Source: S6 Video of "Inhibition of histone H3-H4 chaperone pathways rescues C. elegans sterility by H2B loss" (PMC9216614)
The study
The authors work with C. elegans carrying deletions or mutations of germline histone H2B genes, including a change equivalent to the human cancer-associated H2B E76K mutation (E74K in the worm). They combine these with mutations in histone H3-H4 chaperones, proteins that deliver H3-H4 to chromatin, and examine fertility and cell division.

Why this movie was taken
It belongs to a set comparing oocyte meiosis between genotypes. This animal is "Mut II; cas1100": two germline H2B genes (his-58 and his-66) are deleted, a third (his-48) carries E74K, and the H3-H4 chaperone gene unc-85 carries the cas1100 allele (G111R). Filming is in utero in an anaesthetised worm, by spinning-disk confocal microscopy. Green is GFP::tubulin (microtubules, including the spindle); magenta is mCherry::histone (chromosomes and nuclei). The related figure gives 25°C and also lists a magenta membrane marker; the movie caption does not. Single panel, one frame per minute, clock printed from 0 to 26 min; time zero is defined as metaphase I. No scale bar is given for the movie.

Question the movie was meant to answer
How do the spindle and the chromosomes behave over time during oocyte meiosis in this genotype?

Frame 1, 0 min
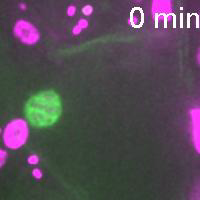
The system is a fertilised C. elegans oocyte completing meiosis inside its mother. The oocyte has no centrosomes, so microtubules gather around the six bivalents and are sorted into a bipolar spindle. In normal oocytes, microtubule bundles run alongside the chromosomes. The spindle then shortens, turns end-on to the cortex and segregates homologues, sending one set into the first polar body; a second spindle then separates sister chromatids. The experiment asks whether this sequence holds when H2B is depleted and partly replaced by E74K, a change expected to weaken the H2B-H4 contact in the nucleosome, while the H3-H4 chaperone UNC-85 is also mutant.

At time zero, defined by the authors as metaphase I, the oocyte has a dense, nearly round tubulin spindle beside a large, brightly histone-labelled nucleus, probably somatic. Microtubule bundles cross it, separated by tubulin-poor channels with only weak histone signal, probably where chromosomes lie. No compact metaphase plate or pair of focused poles is resolved, but an oblique or end-on view could also give this shape, so it is not yet evidence of a defect. The oocyte chromatin is far dimmer than surrounding nuclei; the small compact bodies outside may be sperm nuclei. No segregation has begun.

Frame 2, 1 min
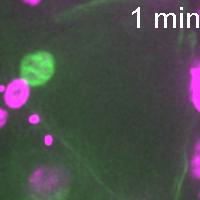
The meiosis I spindle still holds its chromosomes without segregating them, and it has moved slightly toward the edge of the oocyte. The whole field shifted together as the mother moved, but relative to the large neighbouring nucleus the spindle is closer by roughly a fifth of its width, and the two now overlap at their rims. In wild-type oocytes, kinesin-1 brings the spindle to the cortex, so this could be cortical approach. The oocyte being squeezed against the uterine wall, or a small focus change, would look similar.

Inside, a curved microtubule bundle and the tubulin-poor channels beside it stand out more clearly, and the spindle looks marginally smaller. That may be bundling or early shortening, but one minute is too little to tell. Chromatin stays faint, with no separated sets.

One of the two small compact bodies has moved away from its partner, which supports the idea that they are sperm, since these crawl.

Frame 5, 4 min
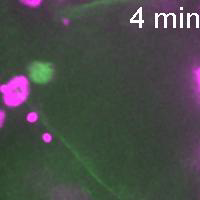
The meiosis I spindle is contracting, with no resolved chromosome segregation. Over three minutes it loses roughly a quarter to a third of its width, mostly by 3 min, while its tubulin signal dims. The chromosome-associated channels and curved bundles blur into an almost even mass. In wild-type oocytes, anaphase-promoting complex activity triggers spindle shortening and rotation before homologues separate, so this is probably that step at about the expected time. An end-on view would make it look round. Focus drift may add to the loss, since other nuclei have blurred, though the neighbouring nucleus stays sharp.

Faint histone signal fringes the spindle margin, too weak to identify as separated homologues.

The spindle no longer overlaps the neighbouring nucleus because it shrank; their centres stay about as far apart, so the earlier cortical approach has not continued. The two compact bodies kept nearly the same spacing, so the earlier inference of crawling sperm is weakened.

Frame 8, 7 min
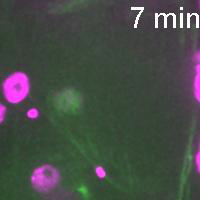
The oocyte is separating its homologues in anaphase I. At 5 min the faint histone signal has gathered into two patches at opposite ends of the spindle, about one spindle width apart; by 6 min tubulin has collapsed into a short oblique band between two histone groups. In wild-type oocytes, spindle poles disassemble in anaphase and microtubules persist between the separating homologues, pushing them apart [PMC5684144], so the band is probably that central array. Both groups are uneven, and some histone overlaps the band, so a bridge or laggard cannot be excluded.

By 7 min only a dim, diffuse tubulin patch remains, with a single histone mass over it. This need not mean the sets rejoined: they may lie above one another after the spindle tilts, and another nucleus has come sharply into view, so the imaged plane or tissue has shifted. No polar body is visible.

The spindle also travelled nearly two of its own diameters, roughly parallel to the line of tubulin at the egg's edge and mostly after 5 min. The whole egg may be sliding in the uterus. One compact body moved steadily the same way while its partner stayed put, reviving the crawling-sperm idea, although the egg could have carried it.

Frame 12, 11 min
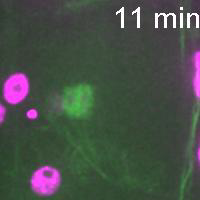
The oocyte has gone from meiosis I into meiosis II and is rebuilding a spindle around the chromosomes it kept. By 8 min tubulin gathers on one side of the dim patch while the main faint histone mass lies on the other, toward the large somatic nucleus; a smaller histone spot sits in a gap within the tubulin. Over the next three minutes the outer histone mass and the growing spindle draw apart. By 11 min a tubulin-poor histone patch sits outside a broad, squarish spindle, whose darker channels carry weak histone signal, probably the retained chromosomes. The outer patch is probably the first polar body. In wild-type oocytes a second acentrosomal spindle likewise assembles around the remaining set. Two chromatin groups reappearing on either side fits the pair seen at 5–6 min and suggests that the single mass at 7 min was two sets overlapping, although chromosome numbers and accuracy cannot be judged, nor is a closed polar-body boundary visible.

One compact body travels steadily away and is last seen at 9 min, still moving after the spindle has stopped sliding, while its partner and the somatic nuclei barely move. This favours a crawling sperm over transport by the egg.

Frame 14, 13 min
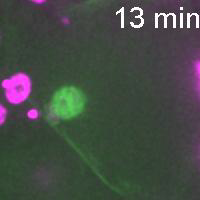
The oocyte is consolidating its meiosis II spindle next to the chromatin it has probably discarded, with no sign yet of sister chromatids separating. The squarish tubulin mass rounds up by 12 min, then brightens and gains a sharper outline by 13 min. Microtubules are probably still being added and bundled, but the focal plane changed at 12 min, so part of the gain may be optical. A tubulin-poor hole with weak histone signal persists inside, probably a chromosome within its microtubule sheath. As in meiosis I, neither poles nor a plate is resolved.

The spindle also moves about a third of its diameter toward the somatic nucleus, with the faint histone patch now against its flank. A web of tubulin fibres has given way to one thin line ending at that patch, probably the oocyte's cortical microtubules seen edge-on. If so, the patch lies at the cortex, which strengthens the polar-body reading, and the spindle is close to the cortex too.

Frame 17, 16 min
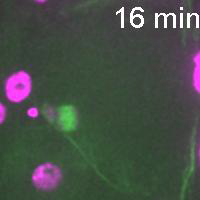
The meiosis II spindle is contracting at the cortex and is probably just entering anaphase II. Between 13 and 14 min it moves about half its diameter to lie beside the presumed polar body, which barely shifts, and against the line of probable cortical microtubules. It then becomes a blunt block, losing about a third of its width along the axis toward the polar body but only a tenth across it. Most of this happens by 15 min, as in wild-type oocytes after anaphase-promoting complex activation. Tubulin stays nearly as dense, but its total in this plane falls by about half from 14 to 16 min, so microtubules are probably being lost as the spindle shortens rather than only packed together. Focus has drifted, since another nucleus has sharpened, and may add to the loss, but defocus alone would not narrow one axis so strongly.

The internal chromosome holes are gone, and from 15 min faint histone signal fringes both the polar-body side and the opposite side. These could be sister chromatids starting to part, but the outer fringe merges with polar-body chromatin, so two sets are not established.

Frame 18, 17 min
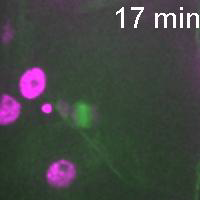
The oocyte is now in anaphase II, with sister chromatids probably parting to either side of the spindle. Faint histone bands flank the tubulin block, one toward the polar body and one toward the egg interior. A dark gap separates the outer band from the presumed first polar body, so it is no longer easily explained as polar-body chromatin. That makes two sets, doubtful at 16 min, much more likely.

The tubulin block dims by about a quarter while changing little in shape: it keeps its length across the axis and narrows by less than a tenth along it, so contraction has nearly finished. In wild-type oocytes, pole microtubules are lost in anaphase while those between the chromosomes persist and help push them apart; this block is probably that central array. Some dimming could be focus drift, since the cortical line also fades.

The field shifted together, and the spindle kept its distance from the polar body. No lagging chromatin is resolved, but histone this weak could be masked by tubulin.

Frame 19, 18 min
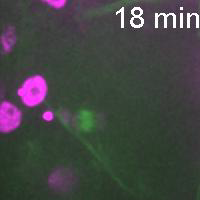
The oocyte is continuing anaphase II, with the two probable sister-chromatid sets moving further apart. The distance between the faint histone bands grows by roughly 30% in one minute. Most of this comes from the inner set, which moves deeper into the egg and now lies clear of the tubulin, while the outer set stays near the presumed first polar body.

Tubulin between the sets stops narrowing along the axis and shortens slightly across it. With chromosomes separating on either side, this supports a central array, which in wild-type oocytes helps push chromosomes apart. No lagging chromatin is resolved, but tubulin could still hide some.

The probable cortical line is now clearer and curves around the outer side of the polar-body patch. It may include tubulin in the polar body's own rim; otherwise that chromatin still lies within the egg cortex, so complete extrusion remains unproven. The focal plane changed again, which may explain the clearer line and the small bright body now beside the somatic nucleus.

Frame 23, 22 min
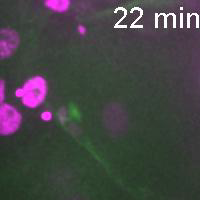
The oocyte is leaving meiosis II and probably building the maternal pronucleus from the chromatids it kept. The inner set moves away from the polar-body side and swells steadily from a thin band into a large, pale, nearly even oval by 22 min. A nuclear envelope has probably formed and is importing histone while the chromatin decondenses. Focus shifts at 22 min, when a somatic nucleus fades, but most of the swelling came before that while this nucleus stayed sharp. A single nucleus suggests that the retained chromatin stayed together, although faint fragments could be missed.

The central tubulin array moves toward the cortex and shrinks into a small oblique wedge, probably a midzone remnant being narrowed as the second polar body separates. The outer chromatid set slides along the cortical line, away from the first polar-body patch, giving two distinct histone patches there. These are probably the two polar bodies, though their closure remains unseen. So the overall sequence completes in this genotype; chromosome counts remain unknown.

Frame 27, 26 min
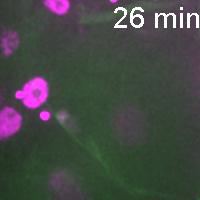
The egg has probably finished meiosis and is growing its maternal pronucleus. The tubulin wedge, probably the last of the anaphase II midzone, shrinks to a small spot by 23 min and is gone by 24 min. Focus changes at 24 min, but the wedge was already shrinking, so genuine disassembly is likely. Both histone patches, probably the polar bodies, stay at the cortex, and neither falls back into the egg, which supports successful extrusion.

The pronucleus moves nearly half its diameter further inward and widens by roughly 40% by 25 min, keeping an even texture. Its histone signal does not thin out as it grows: brightness holds steady to 25 min while the visible area rises by about three-quarters, so the nucleus is probably importing histone as fast as it swells, though moving into focus could add to the gain. The fading at 26 min may be defocus. No sperm pronucleus is identified; the pale body appearing beyond the cortical line probably belongs to neighbouring tissue.

In this animal, both meiotic divisions probably ran to completion and left one visible maternal nucleus. Small segregation errors remain possible, because individual chromosomes were never resolved.

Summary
The oocyte makes two successive spindles without centrosomes, discarding one chromosome set each time. At 0 min, defined as metaphase I, microtubule bundles and chromosome-like channels fill a rounded spindle. It contracts by 3–4 min, and at 5–6 min two faint histone groups lie at opposite ends of a shrinking tubulin band, probably the separating homologues; at 7 min they overlap in a single diffuse patch. From 8 to 11 min, tubulin rebuilds a second spindle around retained chromatin, while a histone patch, probably the first polar body, stays outside. This spindle matures by 13 min, moves beside that patch and contracts by 16 min, losing its internal channels and about half its tubulin in this plane. At 17–18 min two faint histone bands part on either side of the remaining tubulin block, probably the central array that in wild-type oocytes helps push chromatids apart. By 22 min the inner set swells into a probable maternal pronucleus while the outer set joins the first patch at the cortex. The midzone remnant is gone by 24 min, and the pronucleus keeps enlarging without losing histone brightness until 25 min.

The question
In this animal, two spindles assemble, contract and disassemble in sequence, chromatin divides to two sides of the tubulin each time (5–6 and 17–18 min), and two probable polar-body patches and one visible maternal nucleus are left (26 min). Sequence and timing resemble the paper's control movie (Mut I), where two chromatin groups flank a tubulin band at 5 min and one pronucleus is present by 20 min. The same paper's Mut II animal without cas1100 behaves differently: at least three histone clumps surround a branched tubulin array at 5–7 min, and several separate, unequal histone bodies remain at 23 min. This movie shows no such scattering, which is what rescue of segregation by the unc-85 mutation would look like, but each genotype is represented here by one animal. Anaphase I is the less certain step, because the groups are uneven and overlap by 7 min. Weak histone signal and bright tubulin could hide lagging chromatin, and chromosome counts and polar-body closure cannot be judged.

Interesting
1. The meiotic chromatin carries far less mCherry::histone signal than nearby somatic nuclei (0–18 min), which saturate the display. The wild-type movie shows similarly faint spindle chromatin, so dimness alone need not reflect this genotype; the germline may express or incorporate less tagged histone, or the spindle may lie deeper. I am confident of the difference but not its cause. Depth-matched imaging across genotypes and a DNA stain would separate these.

2. Between 17 and 18 min the two chromatid sets move about 30% further apart, and the inner set does most of the moving while the outer set stays near the cortex. The cortex may hold one end so that midzone elongation pushes the other inward. Confidence is moderate, because focus shifted. Three-dimensional tracking with cortical and midzone markers, plus acute midzone disruption, would test this.

3. One compact histone body travels away between 4 and 9 min, and at 7 min lies near the tubulin fibres, while its partner stays put. It moves alongside the spindle at first but continues after the spindle has stopped sliding. It is probably a sperm crawling past the egg; carriage by egg or tissue movement is less likely. Labelling males' sperm before mating and tracking them would settle its identity.

